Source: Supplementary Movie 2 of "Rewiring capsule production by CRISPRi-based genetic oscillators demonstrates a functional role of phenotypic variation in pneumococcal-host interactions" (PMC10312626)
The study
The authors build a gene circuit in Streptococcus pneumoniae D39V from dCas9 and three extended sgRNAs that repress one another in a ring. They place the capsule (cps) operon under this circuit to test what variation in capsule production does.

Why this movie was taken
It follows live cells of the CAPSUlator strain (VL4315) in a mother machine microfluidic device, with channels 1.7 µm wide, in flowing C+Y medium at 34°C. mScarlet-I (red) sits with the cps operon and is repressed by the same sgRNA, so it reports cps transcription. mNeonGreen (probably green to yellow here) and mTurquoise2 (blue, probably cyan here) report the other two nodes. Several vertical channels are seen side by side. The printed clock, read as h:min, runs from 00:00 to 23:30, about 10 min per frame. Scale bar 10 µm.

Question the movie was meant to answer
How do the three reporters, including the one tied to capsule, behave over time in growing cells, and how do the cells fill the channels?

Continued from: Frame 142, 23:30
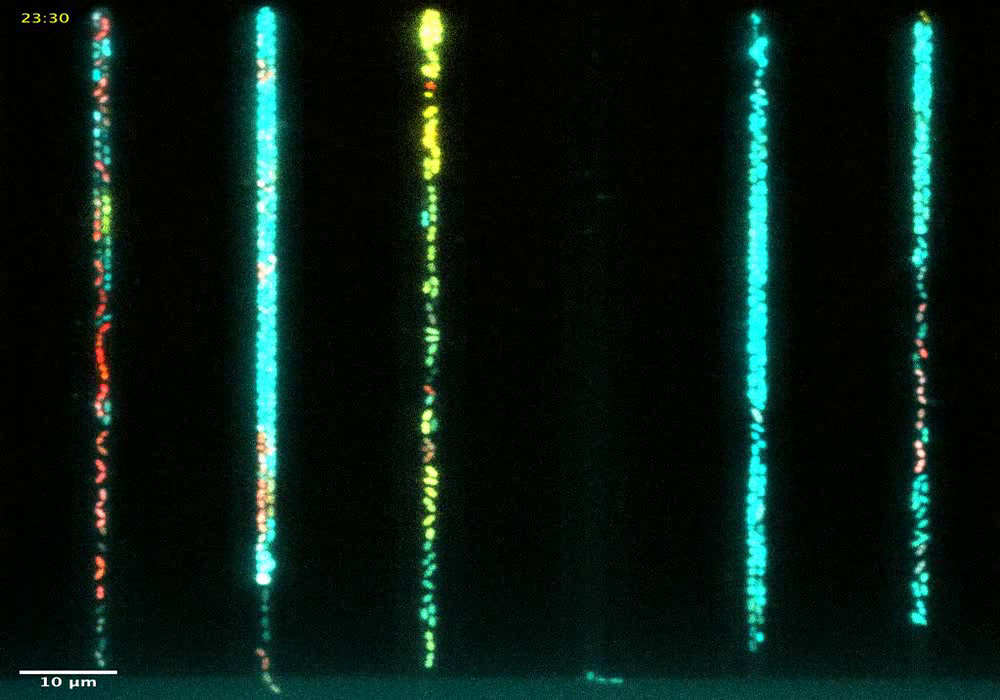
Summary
In these pneumococci, three sgRNAs guide dCas9 to repress one another in a ring, so each node's activity leads, after a delay, to its own repression. Growth dilutes old products, making states overlap, and daughters inherit them. Sparse, out-of-phase cells at 00:00 doubled in about 45 minutes while the channels were open, nearly filled the occupied channels by 04:00, and later grew more slowly, roughly an hour where it could be gauged. Surplus cells then washed out, often in batches.

The main order was mScarlet-I, mNeonGreen, mTurquoise2, then mScarlet-I again. In the channel that began mScarlet-I-positive, mNeonGreen dominated by 05:40, mTurquoise2 held the deepest cells by 07:30, and mScarlet-I returned between 09:40 and 11:50. mNeonGreen rose again around 15:00 and mTurquoise2 by 19:40; from about 20:20 mScarlet-I rose a third time, but only in cells farther out, and the deepest had not returned by 23:30. Compared at the same depth, one turn took about 11–14 hours there and roughly 9–17 hours in other channels, probably eleven or more generations, with ancestry inferred from position. A similar ring in E. coli takes 10–12 hours, 14–17 generations (PMC7265303). Other lineages were out of step, so inherited phase, rather than a shared cue in the medium, probably set the timing. A few clones broke the order, passing from dim to mNeonGreen-rich without a bright mScarlet-I phase (10:00–13:30) or regaining mScarlet-I while still mNeonGreen-rich (19:40–22:00).

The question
The movie answers the question partly. The reporters clearly change in sequence during growth: the channel that began mScarlet-I-positive is mNeonGreen-rich at 05:40, has mTurquoise2-rich and mScarlet-I-rich groups at 15:30, and at 23:30 is mTurquoise2-rich with a new mScarlet-I-positive chain. Renewed mScarlet-I brightening despite dilution (09:40–11:50 and after 20:20) supports repeated cps transcription. Filling from sparse cells to full columns, then outflow, is also clear (00:00, 05:40). Two things stay open. Single lineages are not tracked, so period and regularity are estimates. Capsule itself is not imaged, so mScarlet-I shows when cps is transcribed, not when cells gain or lose their coat.

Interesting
1. mScarlet-I-rich and newly mNeonGreen-rich cells mostly form single files, about 6–7 cells per 6 µm of channel, while mTurquoise2-rich cells pack side by side, about 10. Clones that stayed mScarlet-I-poor packed sideways between single files (10:20–12:10, 12:00–15:30), even where both carried mNeonGreen. Packing thus fits cps history, with inherited capsule perhaps reducing adhesion. Confidence is moderate for the pattern, low to moderate for the cause, because jams and outflow also change spacing. In the paper's other movie cells stay mostly single file in all states, but its strain and channel width are unknown here. Test: cycle the ring in a strain without capsule, and stain capsule on live cells.

2. The same switch can be shared by a column or patchy. cps came on through most of one column within about two hours (07:20–09:20), yet cell by cell in the same channel later (16:20–17:50). It went off in about 1.5 hours in one column (12:00–13:30) and nearer three in its neighbour (09:30–12:30). Phase spread may build up over generations, perhaps through unequal sgRNA or dCas9 inheritance. Confidence is moderate for the pattern, low for the cause. Test: track sisters and ask whether the spread of switching times grows with their distance in the pedigree.

3. A small mTurquoise2-rich group at the short column's closed end barely changed from about 13:30 to 18:50 while its neighbours switched. Slow growth may stall dilution and thus the clock. Confidence is low, since damaged cells would look similar. Test: measure single-cell growth and viability, and vary nutrients.

